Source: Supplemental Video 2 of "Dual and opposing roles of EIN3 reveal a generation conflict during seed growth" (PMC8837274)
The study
The authors ask how the transcription factor EIN3 affects early seed and endosperm growth in Arabidopsis. In ein3 mutants, the nucleus of the second synergid (a cell beside the egg) can persist after fertilization; such nuclei are called synergid-derived nuclei (sdn).

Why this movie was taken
To follow nuclei in young seeds with sdn, from ein3 mothers pollinated with wild type. Pistils were opened 20 h after pollination and the attached ovules kept in medium under oil. The FGR 7.0 marker gives green fluorescence in endosperm nuclei and sdn; the frames carry no labels telling them apart. Single panel, with faint grey ovule outlines. One picture every 10 min for about a day; printed clock apparently h:min:s, with zero set at a reference frame in the two-nucleate endosperm stage. Scale bar 50 µm.

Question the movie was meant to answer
How do the number, position and appearance of the green nuclei change over time, and when?

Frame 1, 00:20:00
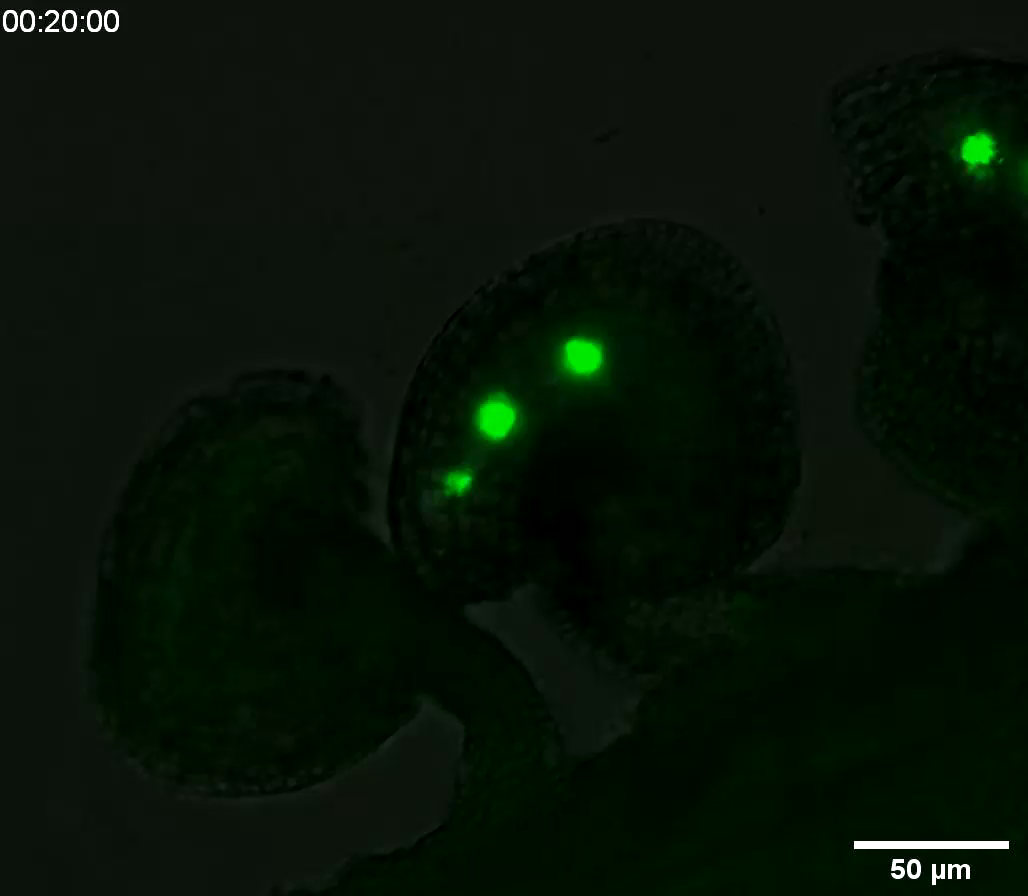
These are young Arabidopsis seeds still attached to the maternal tissue of the opened pistil. In normal double fertilization, a pollen tube discharges two sperm through one synergid. One sperm fertilizes the egg and the other the central cell, which becomes the endosperm, a syncytium whose nuclei divide repeatedly without forming walls. The surviving synergid is normally eliminated: other work shows that its cytoplasm merges with the endosperm and its nucleus breaks down, with EIN3-dependent ethylene signalling contributing. These ein3 mothers can fail at that last step, so the movie can test whether a leftover nucleus stays inert, degenerates, or joins the endosperm's division cycles.

The central seed is at the two-nucleate endosperm stage. Two large, rounded, bright nuclei lie spaced along the curved embryo sac, consistent with interphase after the first division. A third FGR 7.0-positive body, smaller, dimmer and irregular, lies nearest the micropylar end, where the synergids sit, so it is probably the sdn. Its ragged shape could mean condensed chromatin, early degeneration or simply a position out of focus; one frame cannot decide. The neighbouring ovule shows no bright nuclei and may be unfertilized, while the partly visible one has at least one.

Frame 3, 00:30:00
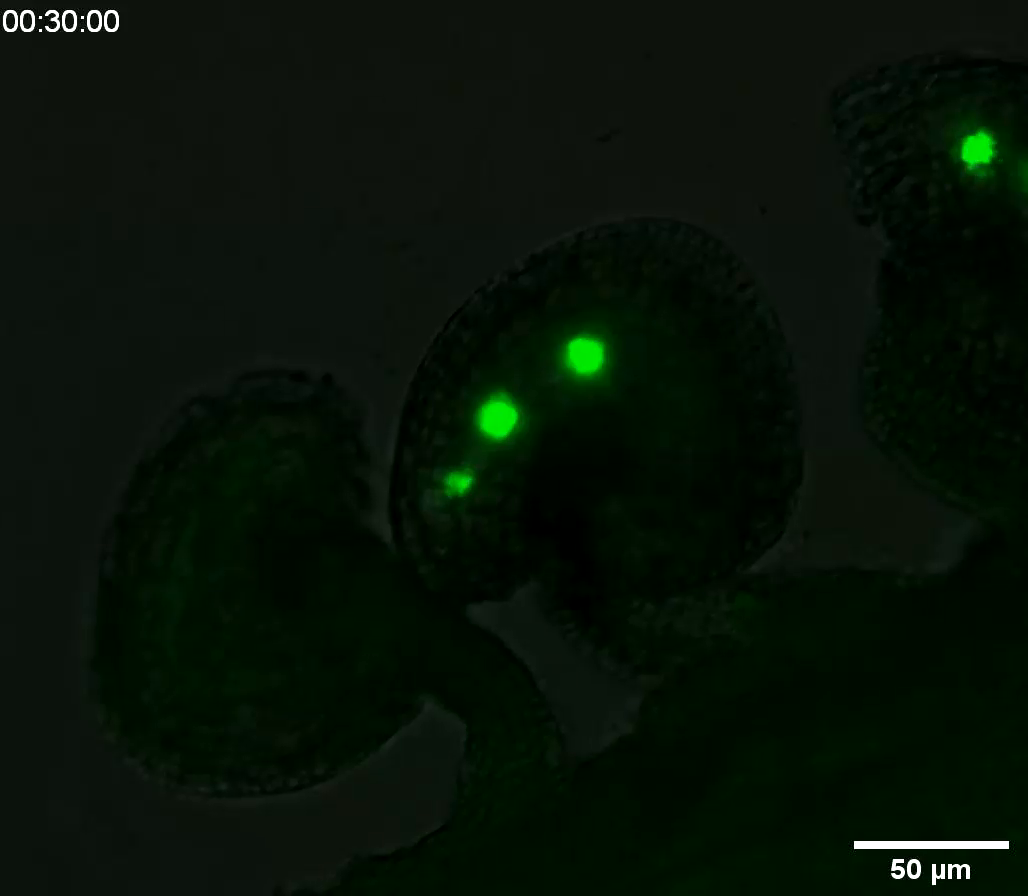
The endosperm remains in interphase at the two-nucleate stage. Both of its nuclei are still rounded, compact and bright, with no elongation, splitting or loss of nuclear signal that would suggest mitosis. They also keep their spacing along the embryo sac, shifting by no more than the seed itself does, so the syncytium's cytoplasm is not visibly repositioning them over these 10 minutes.

The probable sdn also holds its place near the micropylar end, and its small, uneven FGR 7.0 signal neither fades nor spreads. That persistence makes a brief, fast-changing phase such as anaphase a less likely reason for its ragged outline. Stably condensed chromatin, slow degeneration or a position out of focus all remain possible, because one 10-minute step is too short to show gradual breakdown. Whether this nucleus can enter mitosis, and whether it would do so with the endosperm, is still untested.

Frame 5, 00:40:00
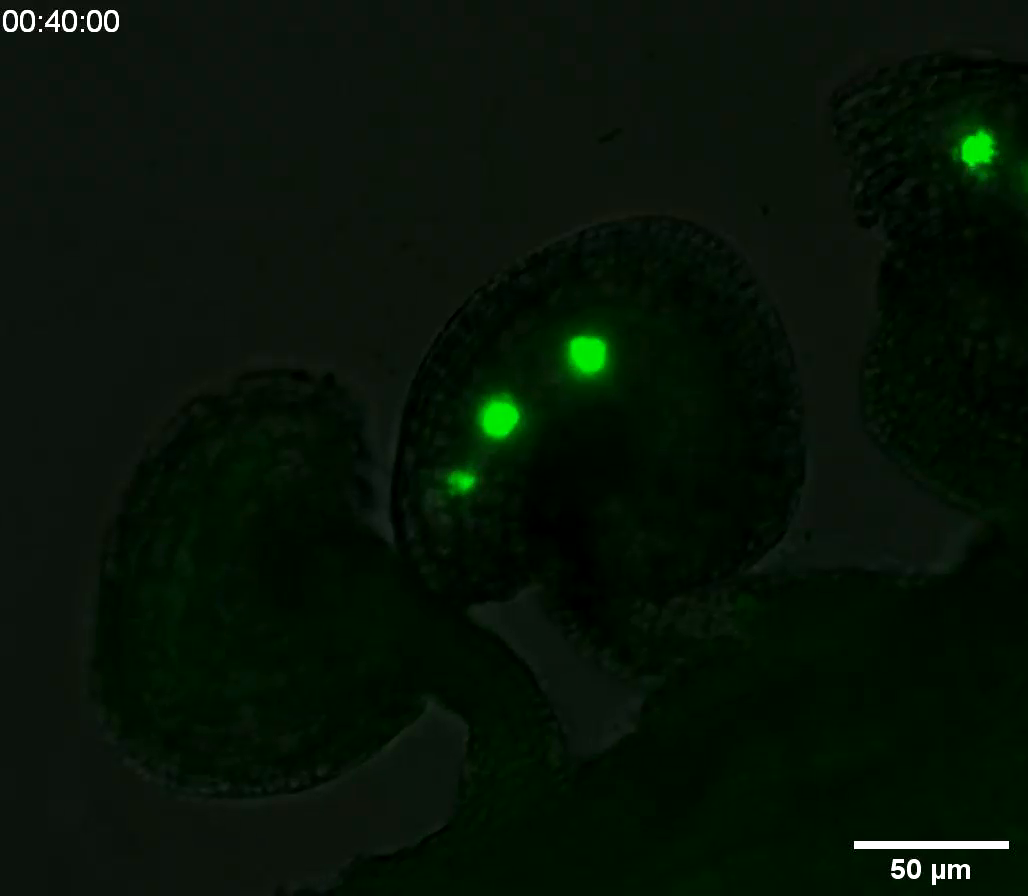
The endosperm stays at the two-nucleate stage, and no nucleus has entered a visible mitosis. Both endosperm nuclei keep compact, bright FGR 7.0 signal and their spacing along the embryo sac, so interphase has now lasted at least the 20 minutes observed. The slight squaring of the nucleus farther from the micropyle is too small to read as chromosome condensation. This pause is unsurprising: even in the fast-cycling syncytium, nuclei need time between divisions to replicate their DNA, though this marker does not report S phase.

The probable sdn is also still there, small and uneven beside the micropylar endosperm nucleus, with no clear loss of signal. Rapid nuclear breakdown is therefore not under way, but slow degeneration remains possible. Its continued fluorescence shows that labelled protein is retained, not that the nucleus is actively transcribing or able to divide.

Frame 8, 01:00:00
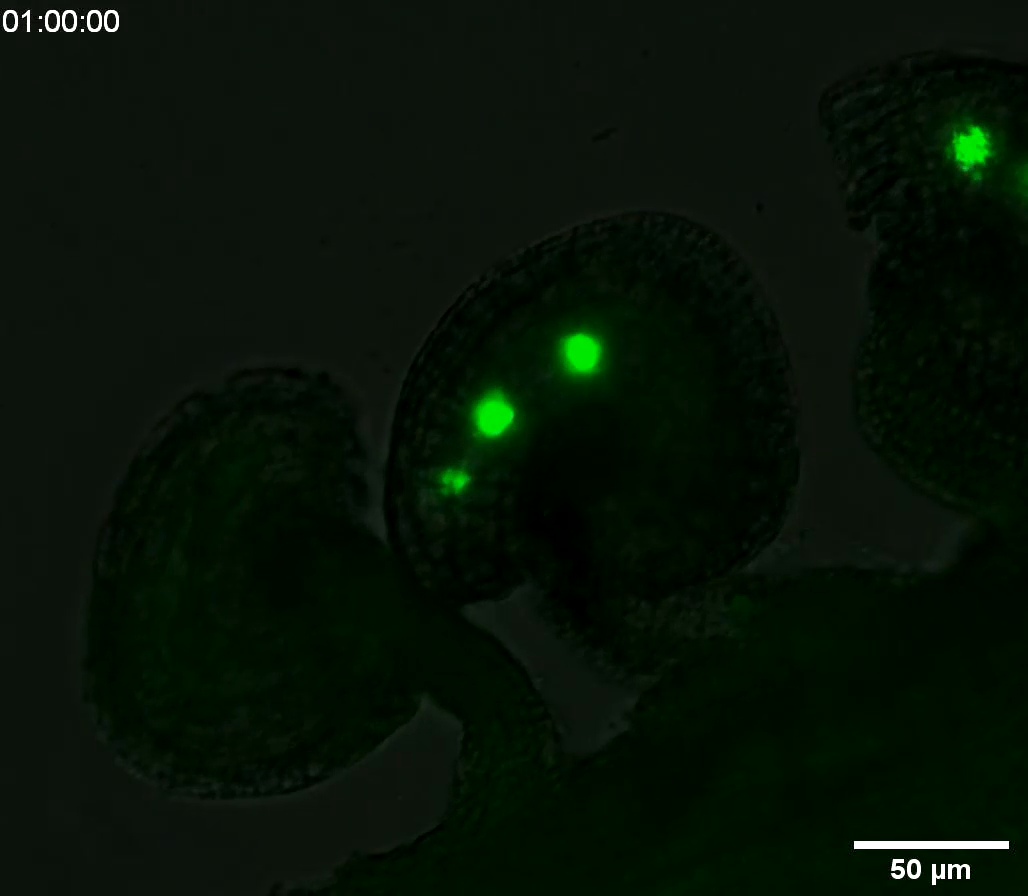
The central seed's endosperm remains in interphase, now for at least 40 minutes, with both FGR 7.0-labelled nuclei still compact, bright and evenly spaced. The far nucleus has lost its slight squaring, which supports reading that shape as a fluctuation rather than the start of chromosome condensation.

The probable sdn stays beside the micropylar endosperm nucleus. Its signal now looks slightly more lobed, but it has neither dimmed steadily nor separated into two bodies, so neither division nor breakdown is shown. Lobing could reflect uneven chromatin, a deformed nuclear envelope or a small change in focus. With no mitosis in the endosperm yet, the sdn's quiet state does not show whether it follows the endosperm's cell cycle.

In the partly visible seed, the nucleus has become more ragged and spread out over these 20 minutes. This may be a change in nuclear shape or early mitosis, but drifting focus could produce the same look, and no daughter nuclei have appeared.

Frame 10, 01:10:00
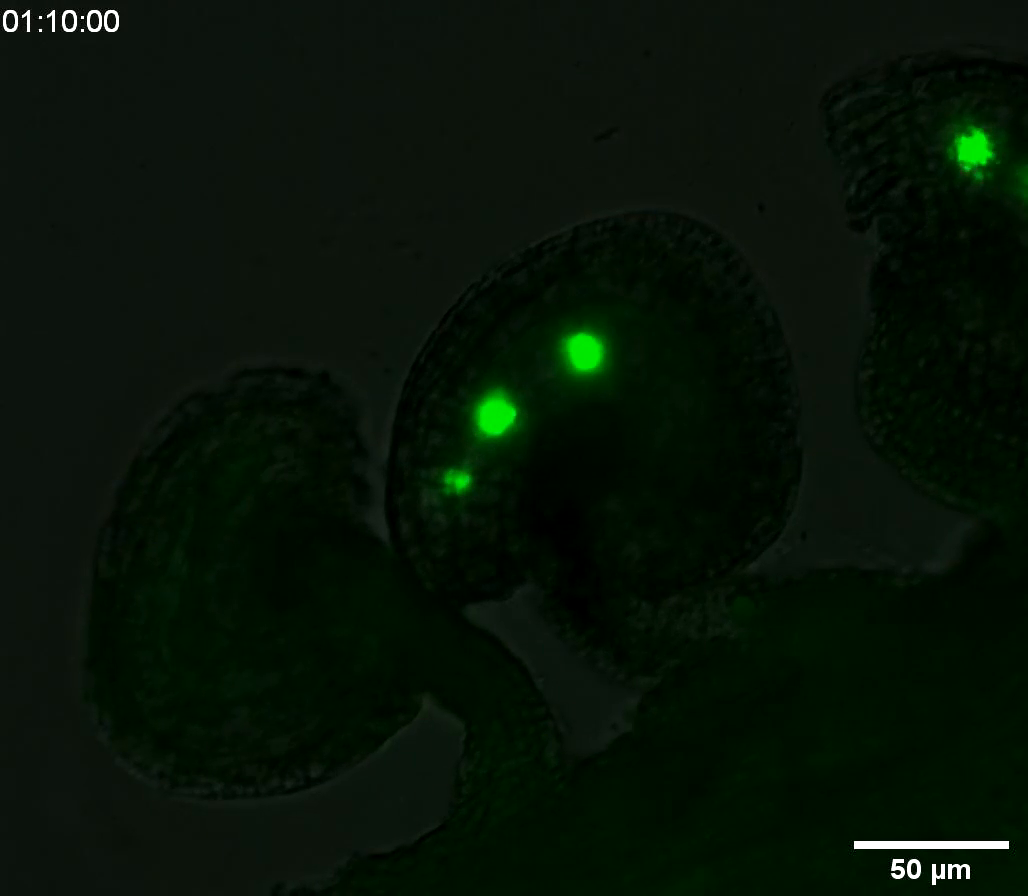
The endosperm of the central seed is still in interphase, at least 50 minutes into the observed two-nucleate stage. Both of its nuclei keep compact, bright FGR 7.0 signal and move only with the slight shift of the whole seed, so neither mitosis nor active repositioning in the syncytium is visible.

The probable sdn also persists beside the micropylar endosperm nucleus. It is still lobed, but its lobes have neither moved apart nor dispersed, which argues against both a division in progress and rapid fragmentation. An unevenly shaped, stable nucleus is the simplest reading, though slow degeneration would look the same over this time.

In the partly visible seed, the ragged nucleus keeps the same extent as ten minutes ago and has produced no daughters, so early mitosis there gains no support. A second signal at the edge of view, already present ten minutes ago, suggests that this seed holds at least two labelled nuclei.

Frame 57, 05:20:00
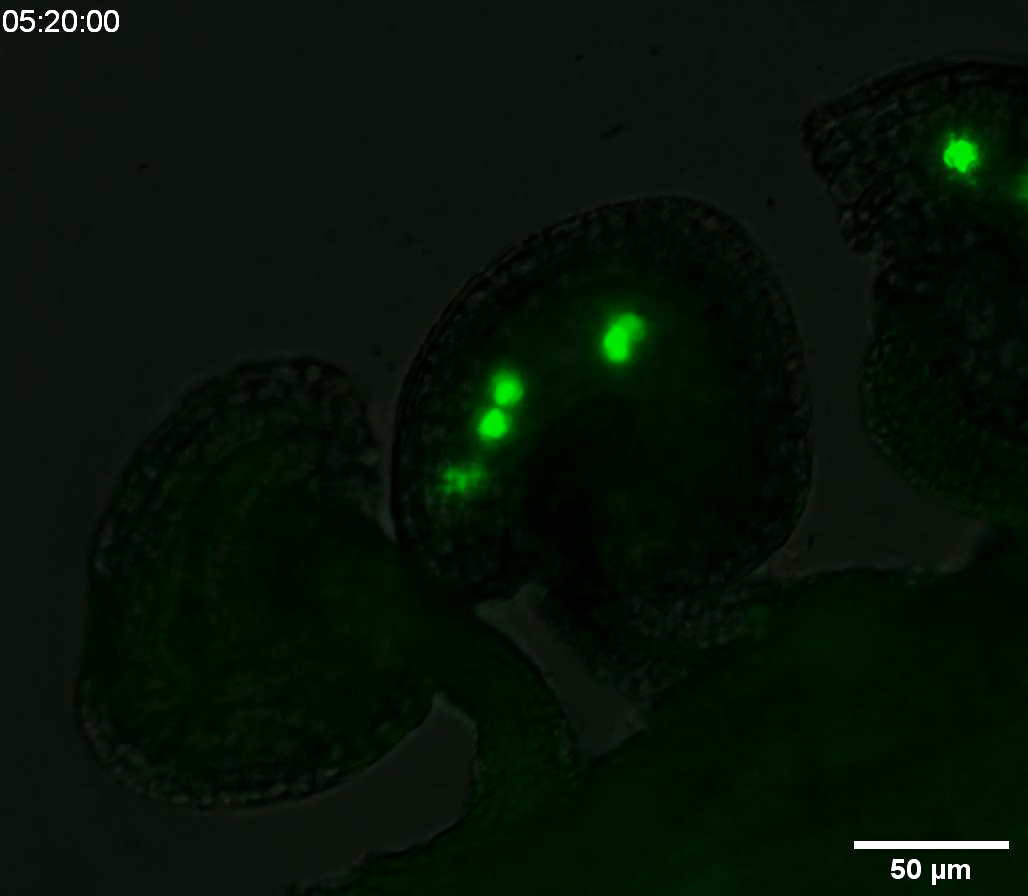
The endosperm has completed a near-synchronous mitosis and is now probably four-nucleate. Both of its nuclei are compact at 01:30, but by 01:40 their FGR 7.0 protein has spread through the curved syncytium, around dark spaces that are probably vacuoles. Plants divide by open mitosis, in which the nuclear envelope breaks down (PMC6527396), so the protein has probably escaped from both nuclei at once. The sac's overall fluorescence is not lost and the nucleus in the partly visible seed stays sharp, which argues against bleaching or defocus. Two centres appear at the micropylar nucleus's site from about 02:20 and are distinct small nuclei by 02:50, probably through import into re-formed envelopes. The far nucleus returns elongated and is bilobed by 03:50, most likely two daughters overlapping in depth.

The probable sdn loses its compact signal in the same ten minutes and regains it alongside the endosperm nuclei from about 02:50. It therefore probably responds to the endosperm's mitotic cues. Diffuse endosperm signal may overlie its site but could not make a compact nucleus disappear. It returns as one ragged cluster, wider than before, without two rounded daughters, so an incomplete division or abnormal chromatin is possible. Whether it lies in shared cytoplasm is not resolved.

The ragged nucleus in the partly visible seed remains single.

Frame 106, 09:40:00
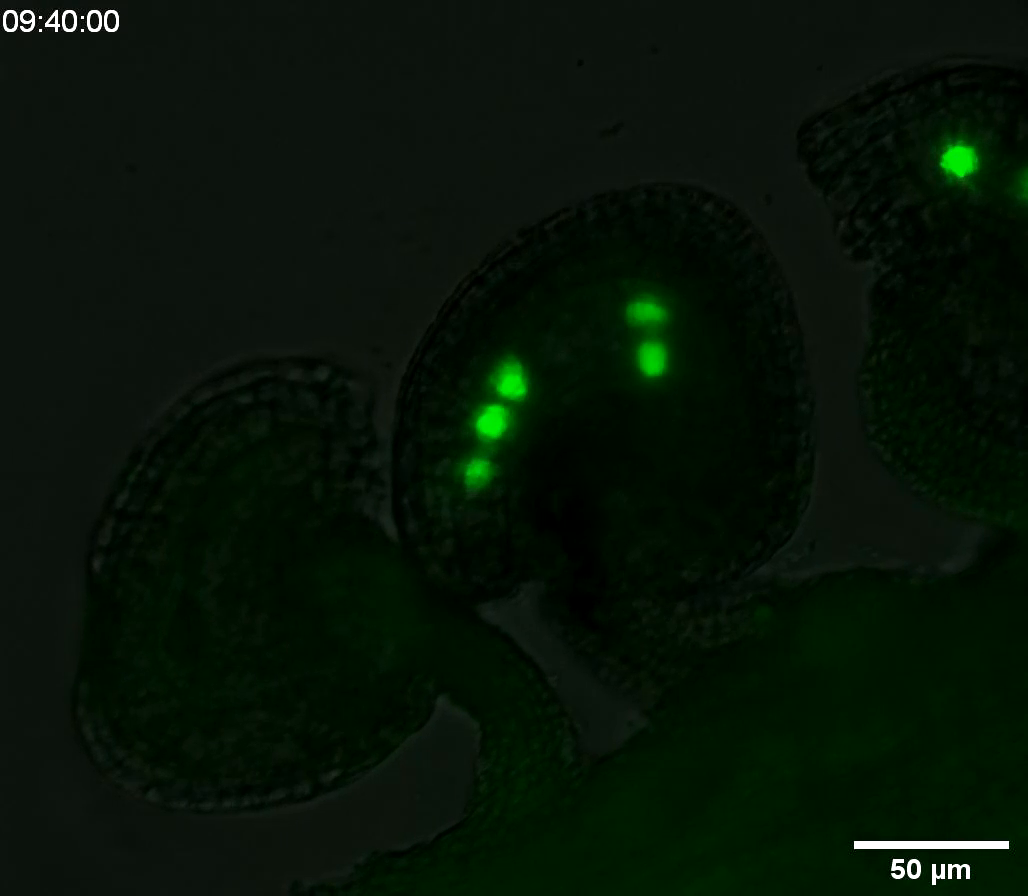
The central endosperm is now clearly four-nucleate. The bilobed far body has resolved into two FGR 7.0-labelled nuclei about 16 µm apart, confirming that it was a pair of daughters overlapping or lying very close together. Sister nuclei in a syncytium are typically spaced by microtubules and cytoplasmic flow, which may be acting here, though tilting in depth could add to the apparent separation. The micropylar pair has stayed close. No further division has followed in over four hours, so this is probably a long interphase. The broad, dim outer far nucleus and the lobed upper micropylar one have not produced separate daughters.

The probable sdn is still single, but it has drawn together into a more compact body and lies several micrometres nearer the endosperm nuclei. This gathering weakens the case for lasting fragmentation. It would fit a nucleus that opened during the endosperm's mitosis and then slowly re-formed without producing two daughters. It may be moving within shared cytoplasm, but its position alone cannot prove fusion with the endosperm.

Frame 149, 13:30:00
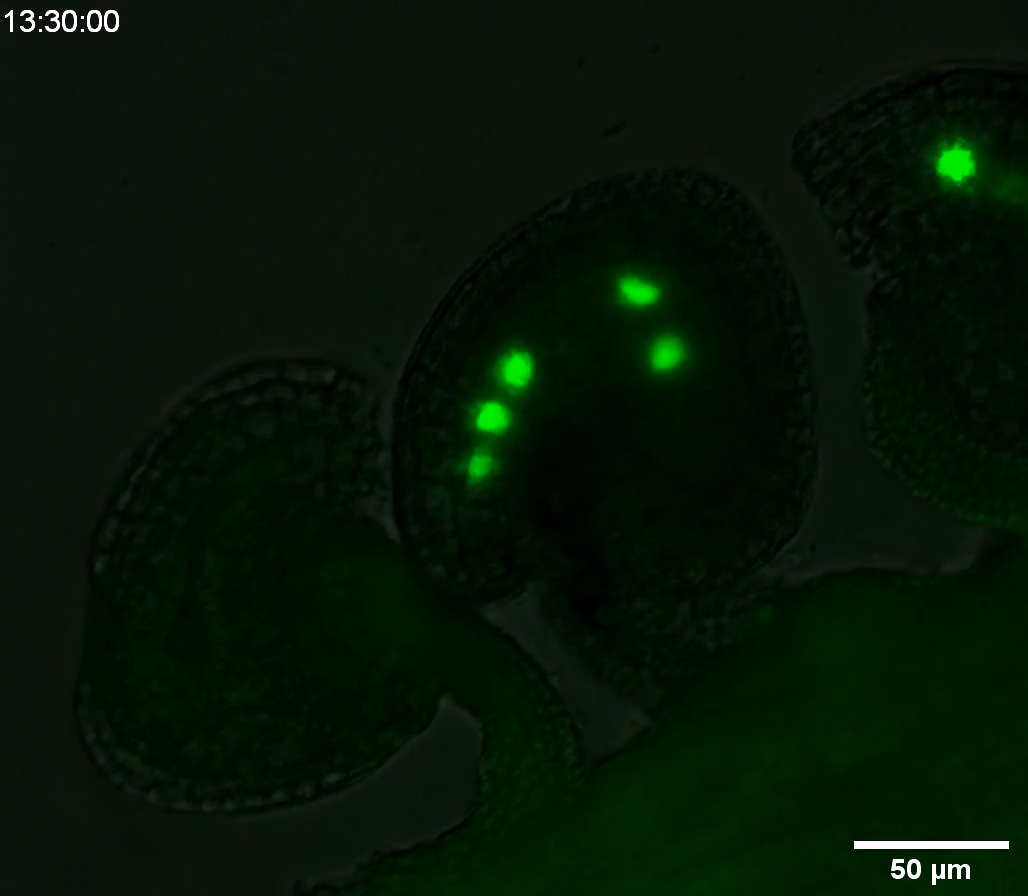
The endosperm is still four-nucleate, roughly ten hours after its daughter nuclei re-formed, but it is slowly redistributing them. The far sisters have moved from about 16 to 22 µm apart, and the micropylar sisters from about 15 to 17 µm. The seed has lengthened only about 4 µm, so stretching alone does not explain the far pair; cytoskeletal spacing or vacuole expansion probably contributes, though a change in tilt could too. The neighbouring ovule has not visibly enlarged, fitting the idea that it is unfertilized.

The outer far nucleus has become brighter and narrower, but it holds this elongated shape for nearly an hour, arguing against anaphase. The long interphase does not require an sdn: a seed without a third micropylar body, in the matching Video 1, is also still four-nucleate at this clock time. A shared cause such as the culture conditions, or simply a slow early cycle, is therefore more likely, although that is one seed against one.

The probable sdn remains single, small and weaker than the endosperm nuclei, about 17 µm from the nearest of them. Its earlier approach has therefore not continued, weakening the case for active movement into the endosperm.

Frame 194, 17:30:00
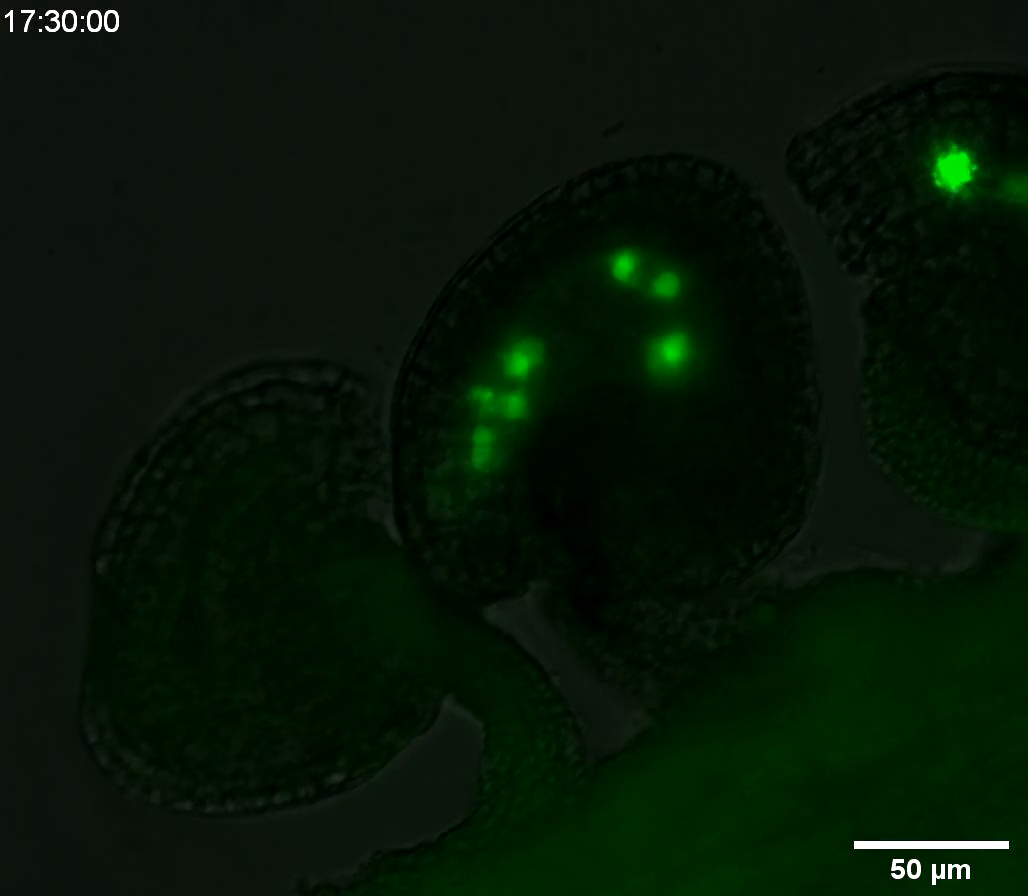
The endosperm has passed through another mitosis, ending an interphase of about 12 hours, and it does so in two closely spaced steps. The far nuclei begin to lose FGR 7.0 at 15:10 and are dispersed at 15:20, while the micropylar nuclei and probable sdn are still compact; by 15:30 these have dispersed too. Recovery starts at the far end, where daughters appear by 16:40–16:50; the micropylar ones resolve around 17:00–17:10. This order suggests that mitotic entry spreads through the syncytium or is timed locally at each end, with the vacuole between perhaps slowing exchange. The bright nucleus in the partly visible seed stays sharp throughout, so defocus or bleaching is unlikely.

The outer far nucleus has been replaced by two bodies about 15 µm apart, and the lower micropylar one probably by two about 9 µm apart. The other two are lobed or haloed, so their daughters may overlap in depth; eight nuclei are likely, but only six are resolved.

The probable sdn disperses with its micropylar neighbours rather than the far pair, as it would if it shared their local mitotic cues, and reappears by 17:10 as a bilobed body. Unlike after the first mitosis, it may now have divided, though completed division and cytoplasmic fusion remain unproven.

